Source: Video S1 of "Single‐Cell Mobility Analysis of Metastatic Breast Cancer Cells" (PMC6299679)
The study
The authors built a clover-shaped PDMS-on-glass microfluidic chip with 96 separate channels, each with its own outlet, to hold single human breast cancer cells apart, measure how far each one migrates, and then collect chosen cells for further analysis.

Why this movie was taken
It documents the cell-loading step, before washing and migration. Cell suspension is pumped into the main inlet at 2.5 µL/min. The view is a single transmitted-light panel of parallel channels running vertically, with no fluorescent marker visible. Each channel is about 30 µm wide and 15 µm high and has one tiny hook at its middle, open toward the inlet (opening 14 µm, rear gap 3 µm), beside a 20 µm bypass; all hooks lie at the same level. The line is not stated for this movie; the paper uses MDA-MB-231, SUM-159 and MCF-7 and shows loading with MDA-MB-231. Inlet side, frame interval and scale bar are not given.

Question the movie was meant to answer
How do cells behave in the channels and around the hooks while suspension flows through?

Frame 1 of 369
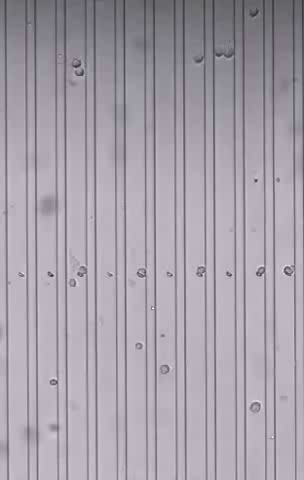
The cells are human breast cancer cells lifted into suspension and carried by pumped medium through parallel channels, each meant to isolate one cell for a later migration test. They look round, as expected of detached cells whose cortex pulls them toward a sphere when there is no spread adhesion to a substrate. At this stage flow, not crawling, should move them.

Each hook is a hydrodynamic trap. Fluid leaking through its 3 µm rear gap should draw a cell in, while the gap is too narrow for a cell body to pass readily. A seated cell should then raise resistance there and send later cells through the 20 µm bypass. The movie tests whether capture and diversion work this way.

Loading is already under way: five of the ten hooks in view hold a cell and five look empty. The held cells sit mostly on the upper side of their hooks, so the inlet is probably at the top. In the third channel a second cell lies just past an occupied hook, consistent with bypass, though one frame cannot show its path. Judged against the 30 µm channels, cells are roughly 10–15 µm across, small enough for the bypass. Two touching pairs upstream could be incompletely dissociated cells or chance neighbours.

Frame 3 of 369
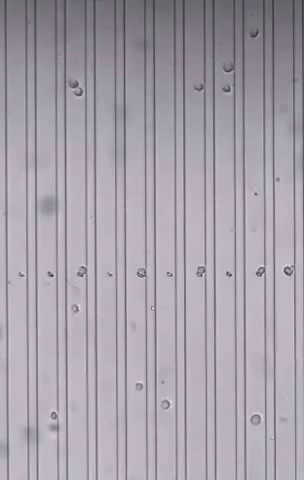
Flow is carrying the free cells while the hooked ones stay put. All five held cells keep their positions, and every clearly free cell shifts downward, confirming that the inlet is at the top. In the third channel the cell beside the occupied hook continues downstream, so that occupied trap still leaves a working bypass. No hook gains a cell.

Advance ranges from about 20 to 60 µm, scaled to the 30 µm channels. The slowest cell, in the ninth channel, is among the largest and nearly as wide as the channel is high, so friction with roof and floor may hold it back. Slower flow in that channel could also contribute, since a small particle there moves equally little. Speed does not simply follow hook occupancy: the cell below the fifth channel's occupied hook moves farthest.

The eighth channel's pair separates, so that contact was weak or incidental; different streamlines probably pulled them apart. The third channel's pair travels together and tilts slightly, consistent with adhesion but not proof.

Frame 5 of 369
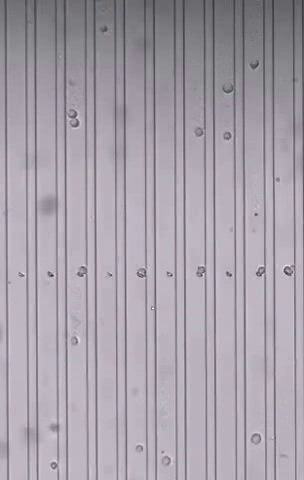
Flow keeps sorting the free cells by speed, and size now looks like a real factor within a channel. In the eighth channel the larger cell advances about 30 µm while the smaller one ahead covers about 70 µm, widening their separation. In the ninth, the large downstream cell moves about 27 µm but a newer, smaller cell about 45 µm. Cells in one channel share the same flow, so slow flow alone cannot explain the large cell's lag, as I suggested earlier. Contact or tight lubrication against roof and floor is more likely, though height within the flow also matters. All cells speed up together in the second half, so a pump pulse or uneven frame timing is likely.

The third channel's pair stays joined as it turns toward the flow axis. Shear rotating an adherent doublet would do this, strengthening the case for incomplete dissociation. All five captured cells hold. A cell enters the fourth channel, whose hook is empty, so it and the eighth channel's pair will test capture.

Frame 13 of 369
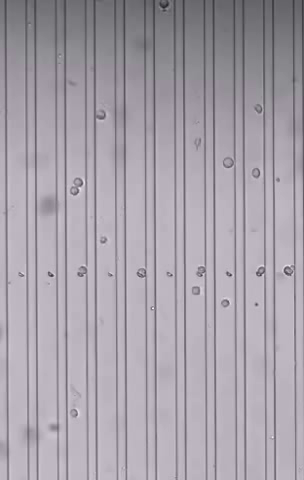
The traps meet two direct tests, and the results differ. In the seventh channel, a cell swings slightly away from the occupied hook and passes through the bypass, leaving the held cell in place, as diversion predicts. In the eighth, the smaller cell approaches nearly in line with an apparently empty hook, yet reappears downstream beside the bypass. The 3 µm gap probably draws only a little of the flow, so a small cell can follow bypass streamlines; debris blocking the hook is another possibility. All five captured cells hold.

Size still goes with lag: in the eighth channel the large cell advances about 110 µm against the small one's 250 µm. The fourth channel's larger follower also trails its small leader, which now nears an empty hook. The third channel's pair rotates past the flow axis still joined, behaving like an adherent doublet. All cells pause together on repeated frames, so the earlier speed-up was more likely uneven timing than a pump pulse.

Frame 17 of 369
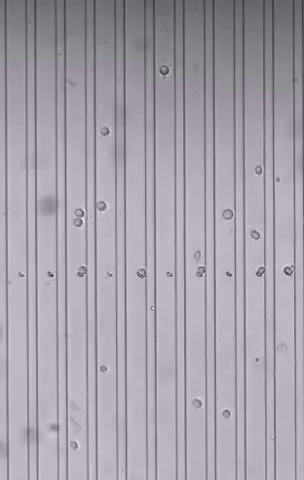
A second empty trap fails to catch a cell. In the fourth channel the small leader passes on the bypass side of the open hook, already offset from its mouth as it approached, and continues downstream. Unlike the eighth channel's cell, it needed no late diversion: probably its streamline simply never led into the hook, so an empty trap captures only cells arriving in the right part of the flow. All five captured cells hold.

Channel flow itself now explains more of the lag than I allowed. In the ninth channel two cells and a tiny particle all advance only about 80–90 µm, and in the third the doublet and a single cell both cover about 45 µm, against roughly 165 µm for small cells in the seventh and eighth. Hook occupancy alone cannot explain this, since the seventh is occupied too. Size or wall contact still matters in the eighth, where the large cell covers 77 µm.

The doublet stays joined but swings back toward the flow axis, perhaps because drifting across the midline reverses the shear.

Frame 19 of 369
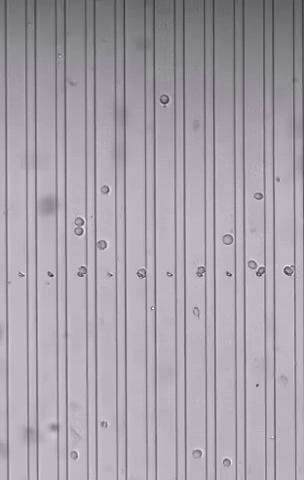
Diversion is under way at the ninth channel's occupied hook. The arriving cell shifts about 5 µm to the bypass side as it comes alongside the held cell, without displacing it. Resistance at the plugged hook probably bends the streamlines around it, though contact with the captive could also push the newcomer aside. In the seventh channel, a faint teardrop-shaped body, perhaps a damaged cell or ghost, also gets past an occupied hook. All five captured cells hold.

The ninth channel's follower turns its long axis from along the flow to across it, as a slightly oval cell tumbling in shear would. Not every suspended cell is therefore spherical, as I first implied.

Lateral position may add to size: in the fourth channel, the larger cell, close to the side wall, advances about 56 µm against roughly 82 µm for two smaller cells nearer the middle. Near-wall flow is slower. The eighth channel's large cell now lines up with an apparently empty hook, a better capture test.

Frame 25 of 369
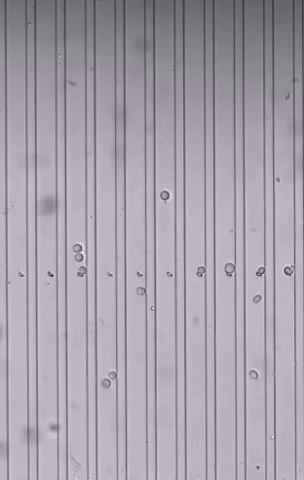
The traps now score both a capture and a loss. In the eighth channel, the large cell drifts almost straight into the empty hook and stays there, so debris was not preventing capture. The small cell that missed this hook had come within about 20 µm of it at the same lateral position, so alignment does not explain the difference; the larger diameter (about 16 against 12 µm) and roughly half the speed probably do, by pushing more of the cell into the flow that enters the hook. At that size it may cap the 14 µm mouth rather than enter fully.

In the fifth channel, the held cell slips free with no newcomer striking it. It creeps about 1 µm downstream, then slides between the hook and the adjacent side wall before reappearing about 25 µm directly downstream. That route fits the narrow rear gap, so pressure probably deformed the cell until it squeezed through.

The ninth channel's follower, nearly aligned with the captive, shifts about 8 µm and bypasses it, stronger evidence for diversion. Both fourth-channel cells pass an empty hook on its bypass side; the smaller then catches the larger, and they travel together. The third channel's doublet nears an occupied hook.

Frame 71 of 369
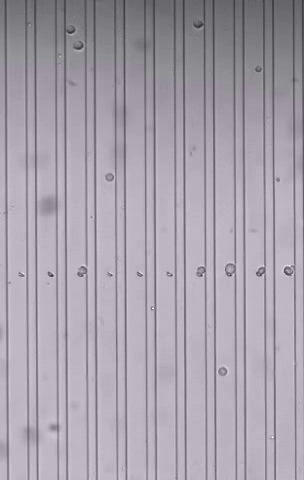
The captive cells now hold firm while flow sweeps everything else past, so occupancy stays at five of ten. Joined pairs give diversion its hardest test: doublets in the third and tenth channels round occupied hooks on the bypass side without separating or dislodging the captive. The tenth's covers about 230 µm both before and after reaching the hook, so even two cells do not jam. Their cohesion supports incomplete dissociation. A single cell also gets past the eighth channel's new captive, so that large cell leaves the bypass open.

Empty hooks gain nothing. At least three cells go by the fourth channel's, and one large and one smaller cell by the sixth's, so size alone does not ensure capture.

Channel flow now looks like the main cause of speed differences: over similar intervals, doublets advance roughly 80 µm in the third channel, 230 in the tenth and probably 480 in the seventh, all with occupied hooks. Flow in one channel also changes with time. The third's doublet goes from about 9 to 26 µm per frame once well past the hook, and the next two cells enter slowly again, while its captive never moves; the tenth's doublet varies far less. Unequal outlet resistance may set the average, but a temporary obstruction outside the view would better explain the swings.

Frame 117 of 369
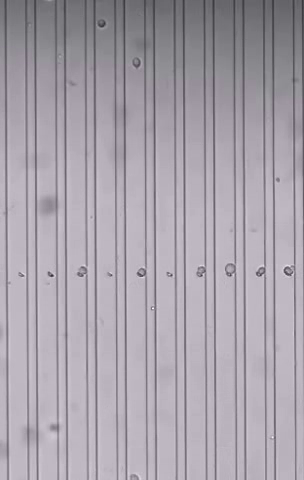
The fifth channel's emptied hook captures a new cell, raising occupancy to six of ten. Two cells of similar size arrive one behind the other: the leader goes onto the hook and settles toward the side wall, and its follower, only about 20 µm behind on the same line, moves over to the bypass, as does a smaller third cell. Capture and diversion therefore follow within a frame or two, as expected if the captive plugs the leak at once. This captive matches the lost cell in size and position yet holds, so that seating alone need not mean prompt escape, weakening my earlier explanation. A stiffer cell is one possibility.

Empty traps remain selective or leaky. A cell comes right up to the sixth hook but does not stay. In the fourth channel one cell enters the hook, then appears just beyond it on the side-wall side in the next frame, so it probably went straight through the rear gap; another takes the bypass.

In the third channel, two neighbouring cells separate from about 27 to 120 µm, passing the occupied hook singly, so they were not firmly joined. The leader starts nearer midchannel, where flow should be faster. Both roughly double their advance per frame midway; other channels show no matching doubling, so flow there probably rose locally again.

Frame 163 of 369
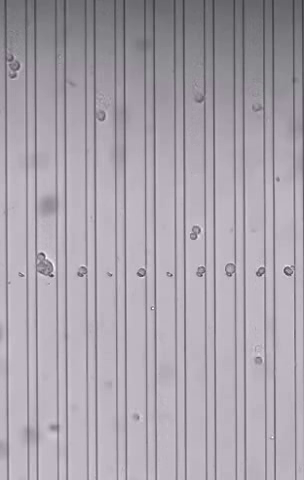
A very large body in the second channel now tests the limits of the single-cell trap. About 24 µm across, granular and lobed, it nearly fills the 30 µm channel and exceeds its 15 µm height, so it is probably flattened between roof and floor; it could be a giant cell or a compact clump. It advances steadily, about 55–75 µm per sampled interval. A small cell closes in at roughly 230 µm per interval, then slows to the large body's pace and stays behind it, so the body obstructs passage. It now presses against the empty hook, but lasting capture is unproven.

Elsewhere, six captives hold, while cells pass occupied hooks five, eight and nine and empty hooks four and six. In the eighth channel, two cells apparently close from 60 µm apart to near contact after bypassing the captive. Contact can therefore arise in flow, so pairing alone is weaker evidence for incomplete dissociation than I suggested. A multicell cluster also enters the first channel.

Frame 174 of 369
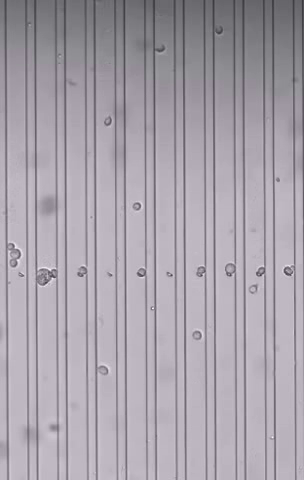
The oversized body in the second channel is being forced off the hook and into the bypass, so its stop there was lodging rather than stable capture. It sits still for most of the interval, probably because pressure builds across a nearly blocked channel. The small cell behind it then swings from the bypass side to the hook side while the large body is still stationary, so it slides or rolls over that body's surface; the two do not turn as one rigid unit. Only afterward does the large body drop beside the hook. Flow probably steered the small cell toward the side that was still leaking. It now overlies the hook, still touching the body, which is about 24 µm across and must deform to clear the 20 µm bypass.

Six captives hold elsewhere. In the seventh channel a doublet turns along the flow and passes the captive still joined, followed by a single cell. An irregular cell passes the ninth's captive, and an oval cell passes the fourth's empty hook. The first channel's three-cell cluster keeps its arrangement over about 285 µm, suggesting adhesion, and nears an empty hook on its bypass side.

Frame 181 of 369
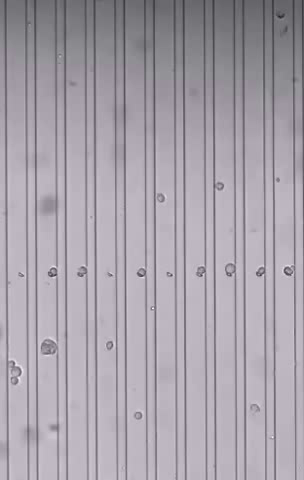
The second channel sorts its two bodies: the small cell stays on the hook while the oversized body is pushed through the bypass, raising occupancy to seven of ten. The large body tapers toward the hook and its neighbour, then breaks contact, rounds up and travels about 100 µm downstream, so it clears the 20 µm bypass by deforming and recovering. Any adhesion between them was too weak to hold against this pull. By partly blocking the bypass, the large body may have sent more flow through the hook and helped seat the small cell.

In the fourth channel, an oval cell overlies the empty hook, then appears directly downstream with no clear slowing. Squeezing through a 3 µm gap should have delayed it, so it more likely slipped around or over the hook, which may be imperfectly formed.

The first channel's cluster passes its empty hook on the bypass side with its arrangement intact, strengthening the case for adhesion. A cell also bypasses the fifth captive, and all six earlier captives hold.

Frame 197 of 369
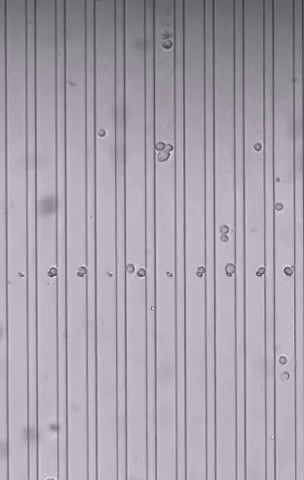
Flow is now assembling a cluster rather than merely carrying one. In the sixth channel, a faster in-line doublet closes on a larger oval cell, then swings side by side behind it, and all three move on in contact. The oval cell had been lagging but speeds up after contact, relative to flow elsewhere, so the doublet may be pushing it or helping to block the channel. Whether the group is adherent is unproven, but a cluster need not mean incomplete dissociation, so the first channel's intact trio is weaker evidence for that than I implied.

All seven captives hold, including the second channel's small cell as the oversized body leaves, supporting stable capture. In the fifth, a new cell already on the bypass side draws level with the captive without obvious slowing. An elongated body passed there earlier; single cells pass the eighth's captive and the sixth's empty hook. The tenth's close pair bypasses its captive with nearly constant spacing.

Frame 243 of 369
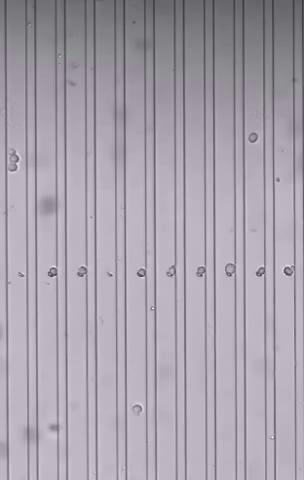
The sixth channel's hook finally captures a cell, raising occupancy to eight of ten; only the first and fourth hooks remain empty. The captive is a faint, irregular cell with a short tail that approached nearly in line with the hook, again favouring alignment over size. It first rests on top of the hook, then settles toward the side wall a few frames later, keeping its tapered outline, perhaps because it is damaged or deformed against the hook. Afterward, a single cell and an in-line doublet pass by the bypass without dislodging it, so this trap also switches from capture to diversion.

Earlier, the sixth channel's assembled trio gave that hook a different test. Its smallest cell caught on the hook mouth while the other two moved past, and the chain stretched; the cell then came away and rejoined them, consistent with a tug through cell-cell contact. The contacts did not last: farther downstream the two smaller cells, still paired, pull ahead of the lagging oval cell. A group assembled in flow can thus stick briefly without firm adhesion.

In the seventh channel, two cells close from about 37 to 20 µm while passing the captive. Other cells pass the fifth, eighth and ninth captives, which hold. A new three-cell chain approaches the first hook from its bypass side.

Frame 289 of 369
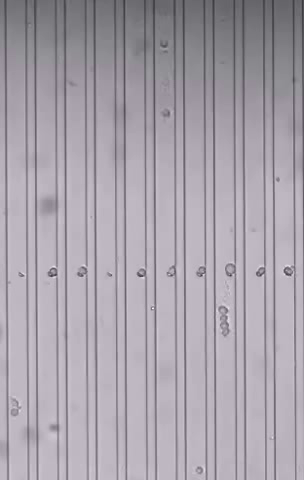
The eight captives now hold against the largest groups yet, so occupied traps divert clusters as well as single cells. A group of three round cells with a fainter body attached clears the seventh hook; the captive shifts slightly in its seat as the group brushes past but stays. A chain of four passes the eighth without moving its captive. The first channel's trio passes its empty hook with its arrangement kept, turning only about 10°, so it behaves as one adherent body; an irregular group then passes the same hook without stopping, one round cell joined to a larger, ill-defined body. A chain can pass by lining up with the flow, needing little more bypass width than one cell. Faint wisps trail several groups; DNA or debris from damaged cells could be helping them stick, but that is a guess without a stain.

In the ninth channel, a cell comes almost up against the captive, nearly in line with it, then appears downstream, so the plugged hook keeps its occupant.

The fourth hook stays empty although one cell reaches about 20 µm directly upstream of it. Alignment is therefore less decisive than I suggested, and a malformed or leaky hook becomes more likely there, since an earlier cell apparently went straight through.

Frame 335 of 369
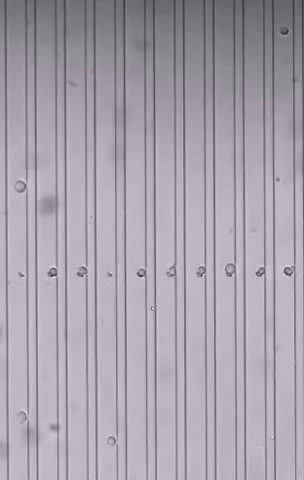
The last two empty hooks each catch a cell and lose it, so loading reaches ten of ten only for about seven frames before returning to eight. In the first and fourth channels, cells nearly in line with the hook stop there. Neither seats stably. The first channel's, about 16 µm across, creeps some 6 µm over about 17 frames as a bulge grows on its downstream side; the fourth's creeps about 2–3 µm in seven frames. Both then come out directly downstream, the fourth's hard against the side wall about 10 µm beyond its hook and both rounding up again. This looks like slow squeezing through the rear gap under steady pressure, with a cell wider than the 14 µm mouth still able to deform enough.

The two escapes nearly coincide, but cells still travelling in the first and ninth channels show no surge then and the eight other captives hold, so chance is likelier than a pressure pulse. Poorly formed hooks could contribute.

Single cells pass the occupied fifth, seventh and ninth hooks; the ninth's swing about 6 µm aside and return. A trio rounds the sixth intact while pivoting, further evidence of cohesion. A large cell now approaches the first hook almost in line, retesting its hold. It moves at only about 60% of the escaped cell's speed at the same time in the same channel, direct support for size or wall drag slowing cells.

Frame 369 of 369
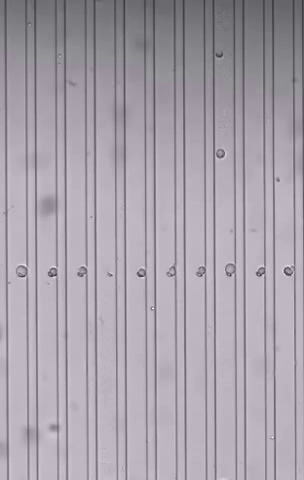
Loading ends at nine of ten: the first hook, which had just lost a cell, captures the large newcomer and keeps it through the last 26 frames, longer than its predecessor stayed. The cell arrives slowly and nearly in line, settles about 2 µm deeper and then stops. At about 17 µm across it exceeds the 14 µm mouth, but so did the escaped cell, only slightly smaller, so width alone does not secure a cell. A little more size, a stiffer body or a shallower seat may have tipped the balance. This weakens the idea that the first hook is simply a poor holder. Longer holding is untested.

Only the fourth hook stays empty. Three more cells pass it, including two with nearly constant spacing; the first overlies the hook and reappears just beyond it, nearly in line, so alignment again does not guarantee capture.

Elsewhere all eight earlier captives hold. A small cell draws alongside the fifth captive on the bypass side and continues, a spindle-shaped body passes the sixth, and single cells pass the eighth and tenth. Filled traps thus reliably divert, whereas empty traps capture selectively.

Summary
Pumped medium carries suspended, mostly round breast cancer cells past hydrodynamic traps. Some flow through a hook's narrow rear gap can draw in a cell, while most probably takes the bypass. A seated cell plugs the gap, so later cells go around it.

Occupancy starts at five of ten. The eighth hook captures a large cell at frame 22; the fifth loses its captive at 24 and regains one at about 91. An oversized body lodges in the second channel from about 162 to 173 and deforms through the bypass, leaving a small cell on the hook. The sixth hook fills at about 210. The first and fourth hooks each catch a cell and lose it at about 326; the first then holds a larger one from 344, so loading ends at nine of ten.

Captives otherwise stay put as single cells, doublets and clusters pass. Cell speeds differ mainly with channel flow, which in the third channel also swings about threefold over time. Size or wall drag adds to this: in the first channel a larger cell moves at about 60% of a smaller one's speed at the same moment. No active migration is evident.

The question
The movie answers this partly: clearly for diversion, less so for capture. Cells travel with the flow and usually pass occupied hooks by the bypass without dislodging the captive (frames 13, 25, 71, 197), even as three- or four-cell groups (289, 335). In the fifth channel the leader of two cells is caught and its follower diverted at once (90–92).

Empty hooks capture selectively. Near-alignment helps, but in the eighth channel a small cell missed from the same lateral position that took a larger one in (11, 22), and many cells miss the fourth hook. Modelling of another trap, with a yeast-sized cell, found reliable capture only when the empty trap carries more flow than the bypass (PMC4661846); a 3 µm gap beside a 20 µm bypass probably falls short. Three captives were lost (24, 326), creeping downstream before slipping out, and another cell apparently went straight through the fourth hook (74–75), so trapping is not always stable. No second cell visibly joins a filled hook.

Fast cells jump tens of micrometres between frames, leaving some routes unseen, and without a frame interval true speeds are unknown. Washing, long-term retention and channel-wide single-cell purity are untested.

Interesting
1. Retention may select for cell mechanics rather than size alone. The fifth hook lost one cell and held another of the same size; a cell about 16 µm across escaped the first hook, while one of similar size stayed in the eighth. Softer cells might escape, biasing which cells enter the migration test. Confidence is low, because hook defects could do this, especially at the fourth hook. Measure stiffness and size of captured and escaped cells, swapping hooks.

2. Clusters vary in cohesion. A trio pivots intact around the sixth hook (308–313) and the first channel's trios keep their arrangement, whereas another group assembles in flow, appears to tug a member off the hook (203–204) and later splits (209–212). Real adhesion in some is moderately likely; its cause is unknown. Compare EDTA, DNase, and E-cadherin or CD44 blocking under controlled shear.

3. Unusual bodies may not be healthy single cells. The 24 µm body deforms and recovers (163–181), so it could be a polyploid giant cell or compact clump; the sixth captive stays faint and tapered (210–369), perhaps damaged. Both identities are guesses. Nuclear, membrane and viability stains would separate them, and damaged captives could otherwise be scored as non-migratory.

